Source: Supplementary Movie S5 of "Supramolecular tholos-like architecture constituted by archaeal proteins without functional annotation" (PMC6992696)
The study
The authors use purified recombinant proteins from the archaeon Pyrococcus furiosus, made in bacteria, and combine mass spectrometry, X-ray and neutron scattering, electron microscopy and high-speed atomic force microscopy (HS-AFM) to study how PbaA and PF0014 assemble together. No cells are filmed.

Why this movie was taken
It shows the sample prepared from PF0014 and PbaA-CΔ30, a mutant PbaA lacking its last 30 C-terminal amino acids; other movies show the full-length PbaA/PF0014 sample and each protein alone. Single panel, HS-AFM in tapping mode, in buffer at room temperature, on bare mica. There is no fluorescent marker: the orange scale is presumably surface height, brighter meaning taller, as is usual for AFM (the paper gives no colour key). The printed clock runs from 0 to 39.5 s over 80 frames, about 0.5 s apart. Scale bar 20 nm.

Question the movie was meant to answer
What overall shape do the particles have when PbaA lacks its C-terminal segment, and how do they behave on the surface over time?

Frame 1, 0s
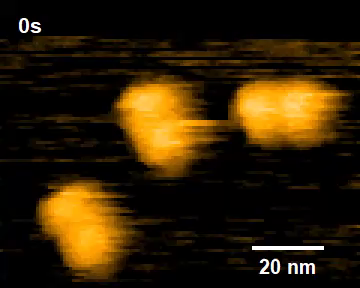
The sample is a protein assembly in buffer, built from two purified *Pyrococcus furiosus* proteins. PbaA is related to proteasome-assembly chaperones, but earlier work found that it forms a homopentamer with no detectable binding to the mature 20S proteasome [PMC3605417]; PF0014 is its partner, and what the pair does in the cell is unclear. Here PbaA lacks its last 30 residues, so the experiment asks whether particles prepared without that tail still have a definite architecture, and whether they hold together, move or come apart on mica under repeated scanning.

At the start, three separate particles lie on the surface, each elongated and two-lobed, with height maxima about 10 nm apart. The matching spacing suggests a repeated architecture rather than random clumping, and the different orientation of one pair argues against a double-tip artefact. Each lobe could be an oligomeric module, perhaps a PbaA ring, in a complex lying on its side. Two complexes adsorbed next to each other, or one protein associating with itself, remain possible, because height alone cannot identify subunits. The overall lengths, near 25–30 nm, are probably inflated by tip broadening, and the streaks trailing from the particles may be tip-tracking lag or loosely held protein. One frame cannot show whether the lobes are stably joined.

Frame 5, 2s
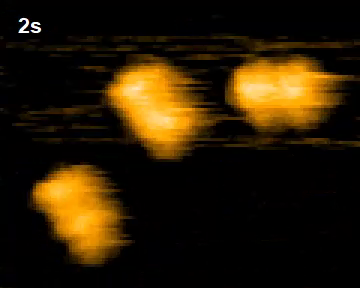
All three complexes stay intact and adsorbed through five successive scans. Each keeps its two height maxima about 9–11 nm apart, with no lobe lost, gained or exchanged with a neighbour. Two separate proteins that had merely landed side by side would be free to shift independently under the tapping tip, so lobes moving as a unit favour a physical connection within each particle, although tight anchoring of both lobes to mica could look similar over 2 s. The persistence suggests that the truncated PbaA still supports a definite assembly, without showing which protein forms each lobe.

The particles also shift together by 4–5 nm, mostly in the same direction, which is best explained by stage drift rather than diffusion. The middle complex may have turned by some 10–15° in the last scan relative to the others, perhaps pivoting on a weak contact, but the change is close to scan distortion. The streaks beside the particles vary from scan to scan, so they give no evidence of a stable protein extension.

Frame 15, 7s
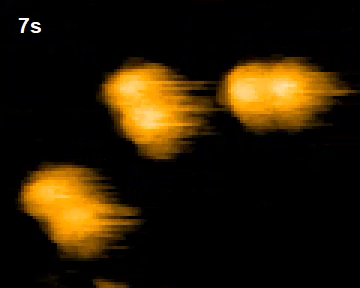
All three complexes keep their two-lobed form for another 5 s. The lobes remain roughly 9–11 nm apart in every scan, with no detachment or visible exchange. The two halves therefore probably belong to one assembly that survives without PbaA's last 30 residues, though firm adsorption could also hold neighbours in place.

The complexes seem to rock slightly rather than diffuse. The small turn of the middle one at 2 s is undone by 3 s, and apart from one deviant scan at 4 s it then stays near its original pose. The lower-left one keeps its pose until 6 s and then turns by about 10° by 7 s, while the middle one barely turns. Uniform drift cannot turn one complex and not the other, so weak contacts with mica probably allow some rocking, although lobe positions are blurred enough to keep this tentative.

The trailing streaks lie on the same side of every complex whatever its orientation, which now favours tip-tracking lag over loose protein. Part of another particle appears at the lower edge from 2.5 s, too cropped to assign a shape; drift probably brought it into view.

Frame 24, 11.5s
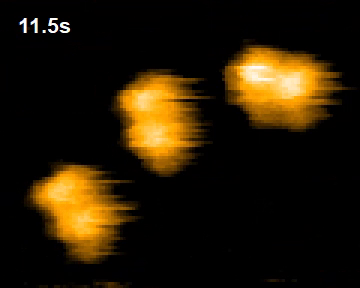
The two lobes of each complex now move as one body, which is the strongest evidence so far that they are physically joined. The middle complex holds its pose until 10 s. It swings nearly 30° by 10.5 s and about 35° by 11 s, shifting about 5 nm relative to the lower-left one, and by 11.5 s it has turned most of the way back without returning to its old site. The right-hand complex then turns about 15° and moves about 3 nm the opposite way, so drift cannot explain both. Because the lobe spacing stays close to 10 nm, anchoring of separate neighbours now looks less likely.

Such jumps between pauses suggest that a few weak contacts with mica break and re-form; this goes beyond the slight pivoting noted earlier. Thermal motion could drive them, but scan noise from 9 to 11 s makes a push from the tip plausible. The right-hand complex also reads taller at 11.5 s, perhaps tilted upward, although one scan cannot exclude a feedback error. Nothing visibly separates, so the truncated assembly seems mobile but robust.

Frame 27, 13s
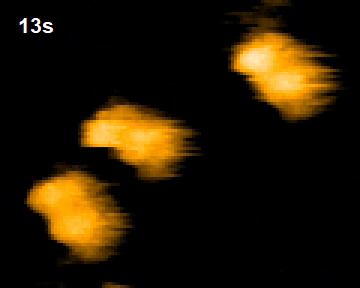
The middle complex breaks away from its pose again. After holding nearly still until 12 s, it turns about 25° by 12.5 s and roughly another 40° by 13 s, ending about 6 nm closer to its lower-left neighbour without touching it. Its lobes keep roughly their spacing, which again favours a physical connection. The last angle is uncertain because one lobe ends abruptly along a scan line, so the complex probably moved while being imaged.

The right-hand complex turns about 20° and shifts 3–4 nm, while the lower-left one barely turns, so each complex seems to have its own grip on mica. Repeated weak-contact release, thermal or tip-driven, would explain this.

The right-hand complex still reads tall at 12 s and lower by 12.5 s. This fits tilting and settling, but its neighbours' heights also change, so part is probably instrumental. Faint caps on the same side of all three are more likely a tip effect than protein released from the assemblies.

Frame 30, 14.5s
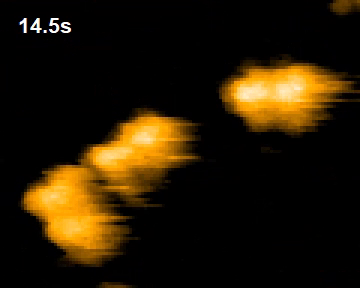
The complexes keep slipping on mica without coming apart, and two of them now reorient sharply. The right-hand complex holds still until 13.5 s, begins to turn during the 14 s scan, where its edge is cut along a scan line, and by 14.5 s has swung about 40° and shifted roughly 6 nm. The middle one turns slowly until 14 s, then swings about 50° the opposite way and moves some 5 nm. Both keep their lobe spacing near 10–11 nm, as expected of a joined body whose mica contacts fail before its internal ones. The lower-left complex barely turns, so image distortion cannot explain this, though tip pushing still could.

The middle complex now meets the lower-left one at their blurred outlines, but both pairs of lobes stay distinct, so there is no sign of fusion or subunit exchange. The low shoulder stays on the same side of the complexes as they rotate, which suggests a tip artefact rather than additional protein.

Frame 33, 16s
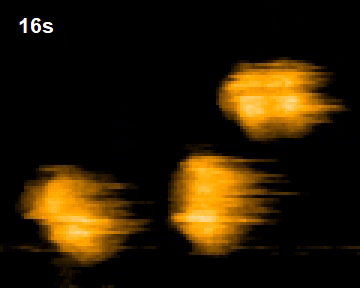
The middle complex loses its grip on mica and lands about 30 nm away, apparently in one piece. At 15 s it only turns about 20°. In the 15.5 s scan just its lower part is recorded before one saturated line, with bare mica where the rest should be. By 16 s a complex of similar size stands in previously empty surface with its long axis turned nearly 90°. It is probably the same complex, although a swap with one from solution is possible. The tall line at the break makes a push or brief pick-up by the tip likelier than thermal diffusion, as this jump far exceeds earlier ones.

Its two maxima, though less distinct, remain roughly 9–12 nm apart, so the joint between its halves probably outlasted its mica contacts. Its contact with the lower-left complex broke without visible loss from that neighbour, which barely turned, so they were probably not bound. The right-hand complex's doubled maxima across a scan-line step probably reflect movement or a feedback shift, not new lobes.

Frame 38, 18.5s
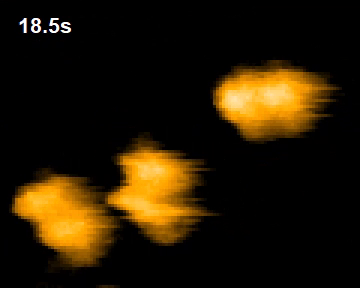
The relocated complex regains a clear two-lobed form by 16.5 s, with its lobes about 10–11 nm apart, which strengthens the view that the assembly moved intact and re-adsorbed. It has not anchored firmly. It creeps about 3 nm toward the lower-left complex until 17.5 s, its axis turning about 15° and then swinging partly back by 18 s, and closes another 7 nm in the next scan, ending at 18.5 s with its blurred outline at that neighbour's edge. The other two complexes move only a few nanometres, so this is real sliding, probably over weak mica contacts, with thermal motion or the tip as the driver. Attraction to the neighbour is possible but unproven.

At 18.5 s its lower lobe looks slanted and the waist deeper. Movement during the scan probably explains this better than the halves opening.

The right-hand complex shows just two lobes again, supporting a scan artefact at 16 s. It still reads taller than the others, so it may lie differently on the mica.

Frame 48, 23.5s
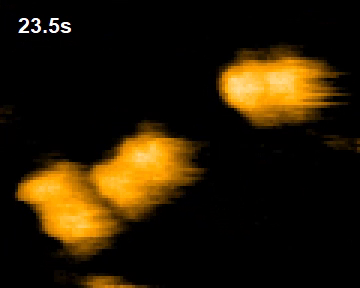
The roaming complex stops sliding and settles end-on against the flank of its lower-left neighbour. Between 18.5 and 19.5 s it turns roughly 35–40° and presents one lobe to that neighbour, the two long axes almost perpendicular, and it then holds this pose for about 4 s with only slight wobble. Direct contact may be steadying it, as a weak protein–protein attraction or simple steric blocking, but a better grip on mica would look the same. A groove between the two persists and is clear at 23.5 s, so nothing suggests fusion or subunit exchange, and tip broadening may hide a real gap.

Its lobes again look compact and about 10–11 nm apart, so the slanted lobe and deep waist at 18.5 s were probably motion during scanning, not opening of the assembly. The right-hand complex also stays two-lobed and tall. By 23.5 s all three have shifted about 3 nm together, as drift would do, so their joint movement does not test whether the touching pair is bound.

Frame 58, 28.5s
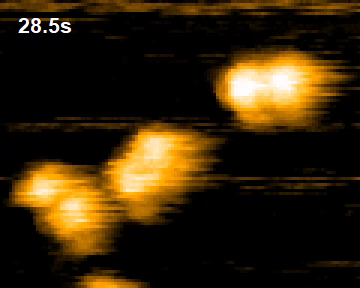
The roaming complex stays parked beside its lower-left neighbour until about 27 s, but the two seem to move independently, so they are probably not firmly bound. Between 26 and 27 s the lower-left complex, until now the steadiest, turns about 15° and keeps the new pose, while its neighbour hardly turns. The roaming complex then edges away, its centre moving from about 22 to 26 nm from its neighbour's by 28 s with no clear turn, and at 28.5 s, at the same distance, it reads about 15° rotated. Steric contact or separate grips on mica therefore explain the earlier pause better than stable association. A weak, transient attraction remains possible. The gap appears in two scans, but the last turn is tentative because one lobe is cut along a scan line.

Both complexes and the right-hand one remain two-lobed, so the truncated assembly still shows no sign of splitting. A tall line at 24.5 s dislodges nothing, but in the next scan all three images shift about 3 nm together and the right-hand complex gains a low skirt on its lower side, which fits a changed tip better than added protein. All complexes read taller at 28.5 s amid streaks across bare mica, which points to unstable imaging, not swelling.

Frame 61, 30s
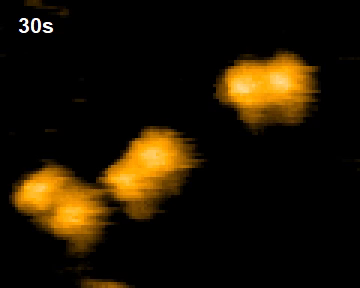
The roaming complex swings its axis back while keeping its two lobes about 9–10 nm apart, so it is still rocking as one joined body on weak mica contacts. It turns about 15° in all, in two steps of 7–8°, between 28.5 and 29 s and between 29.5 and 30 s. It does not return to its neighbour, however: the two centres stay about 26 nm apart through 30 s, 3–4 nm wider than during the long pause, even though the blurred outlines still come close. The small departure was therefore real and has lasted, while the odd angle at 28.5 s, when one lobe was cut, may have been partly a scan artefact. A pair that can part by a few nanometres without either complex changing form was probably held only loosely, by weak attraction or steric contact, if at all.

The other two complexes barely move and stay two-lobed. All three read lower than at 28.5 s as the streaks across bare mica fade, which supports unstable imaging then rather than a structural change. By 30 s their trailing streaks have also shortened and the outlines are narrower, so the earlier widths were partly inflated by poor tip tracking.

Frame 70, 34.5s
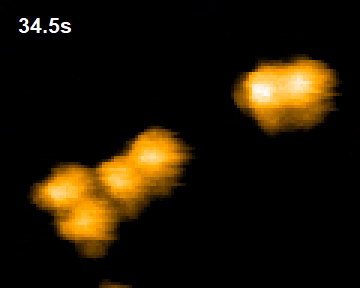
The roaming complex closes on its lower-left neighbour, and the two now meet in a T, one lobe of the roamer facing the flank between the neighbour's two lobes. Until 33.5 s it mostly rocks in place, moving 2–3 nm nearer at 31.5–32.5 s and then back. At 34 s it has turned about 12°, with its edge notched along a scan line, then swings about 25° the other way by 34.5 s, so the deep waist at 34 s is probably motion during scanning, not opening.

Over the same two scans the neighbour turns nearly 20°, after rocking by about as much before. The neighbour's centre and the right-hand complex both drift roughly 6 nm the same way between 33.5 and 34.5 s. The roamer did not follow, so relative to them it really slid some 7 nm, bringing its centre from about 27 to 21 nm from its neighbour's. Weak attraction, steric fitting or tip pushing could produce this; one scan cannot establish binding. A groove remains and the facing lobes sit about 15 nm apart, wider than the 10–11 nm within each complex, so there is no sign of merging. All three complexes keep two lobes, again consistent with a sturdy internal joint despite the missing tail.

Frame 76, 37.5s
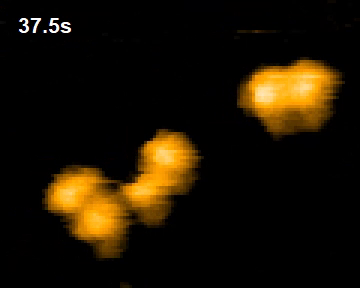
The roaming complex loses its T-shaped contact, so the meeting at 34.5 s was probably a brief encounter rather than docking. The T lasts until 36 s with only wobble. By 36.5 s the complex has turned 25–30°, and by 37 s a little under 10° more. Its outer lobe hardly moves relative to its neighbour while the near lobe swings about 5 nm out of the notch, as if the outer end holds the stronger grip on mica. Scan noise at 36 s, just before the swing, makes a nudge from the tip plausible, though thermal motion could also break so weak a contact.

The swing partly reverses at 37.5 s. The near lobe is sliced along scan lines then, so the narrow waist and slightly longer spacing, near 11 nm, probably reflect motion rather than opening. The neighbour wobbles by 5–15° between scans, so its turn at 34.5 s was no clear response to contact. All three complexes stay two-lobed, with no visible subunit exchange.

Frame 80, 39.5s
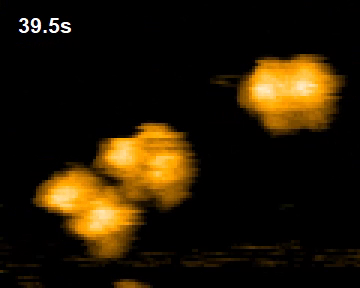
The roaming complex swings again as one body, pivoting about its outer lobe. Between 37.5 and 38 s its axis turns about 60°: the near lobe sweeps roughly 10 nm while the outer lobe moves only about 2 nm, supporting the earlier idea that the outer end grips mica more firmly. It turns another 20° by 38.5 s, with scan-line cuts in its near lobe, and then rocks partly back. It now lies flank to flank with its neighbour, their long axes 10–30° from parallel. A groove remains and their closest lobes are about 18 nm apart, so packing of blurred outlines or weak attraction fits better than a fixed binding site. Streaks on mica at 38 s keep a push from the tip plausible.

The striped outer lobe at 39.5 s is probably movement or unstable tracking, not breakup. All three complexes finish two-lobed, so assemblies prepared with truncated PbaA keep a sturdy overall architecture throughout. Height alone still cannot assign PbaA or PF0014.

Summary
Assemblies prepared from PF0014 and tail-less PbaA behave as sturdy two-lobed bodies that grip mica less firmly than their halves grip each other. From 0 s, three complexes each show two height maxima, usually 9.5–11 nm apart. At 11–14.5 s the middle and right-hand complexes turn in jumps of up to about 50° between scans, often independently, while the lower-left one barely turns, so drift cannot explain them. At 15.5–16 s the middle complex probably detaches and lands about 30 nm away, still two-lobed by 16.5 s. A tall scan line at the break suggests a push from the tip. This complex slides up to its lower-left neighbour, settles end-on against it from 19.5 s, edges 3–4 nm away by 28 s, meets it in a T at 34.5–36 s, then turns about 60° at 37.5–38 s and ends flank to flank. These shifting poses suggest weak or incidental contact. No complex visibly splits, merges or exchanges lobes.

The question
The movie answers this partly. Without PbaA's C-terminal segment, particles still have a compact, elongated, two-lobed shape, clear at 0, 11.5, 30 and 39.5 s. They rock, pivot, slide and once probably jump, at 11–16 s and 37–38 s, yet stay whole. Odd shapes such as the slanted lobe at 18.5 s revert in later scans, so they are probably motion artefacts. The companion full-length movie (S1) shows one elongated particle with two maxima about 12 nm apart for 3.3 s, so the tail is probably not needed for the overall form; one brief example cannot show whether the small spacing difference, or the motion seen here, depends on the tail. PbaA alone (S2) shows rings about 10 nm across, and PF0014 alone (S3) mostly much smaller particles, so neither protein alone looks like these complexes. Only three particles are followed, tip broadening blurs size and shape (outlines narrow by 30 s as tracking improves), and tip forces probably drive some motion. The frames cannot locate PbaA or PF0014, or prove composition.

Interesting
1. Each complex has two lobes of similar height, and no end-on ring is seen, although PbaA alone shows rings in its own movie. The complex may be a symmetric dimer of modules lying on its side, perhaps two PbaA rings bridged by PF0014. Confidence is moderate for two similar modules and low for their identity. Native mass spectrometry, cryo-EM and HS-AFM with one protein tagged would test this.

2. The roaming complex pivots about its outer lobe at 36–38 s, which moves only about 2 nm in the largest swing. One end may expose a stickier surface, or mica may have a sticky spot there. Both ends slid together at 33.5–34.5 s, so no such grip is permanent. Confidence is low, from one particle. Many tracked particles, varied salt and coated mica would separate these.

3. The roaming complex approaches its neighbour repeatedly in different poses. This could be weak, non-specific attraction, or chance and tip pushing. Confidence in attraction is low. Varying tapping force and scan direction, with dwell times compared to random encounters, and concentration-series scattering would test it.

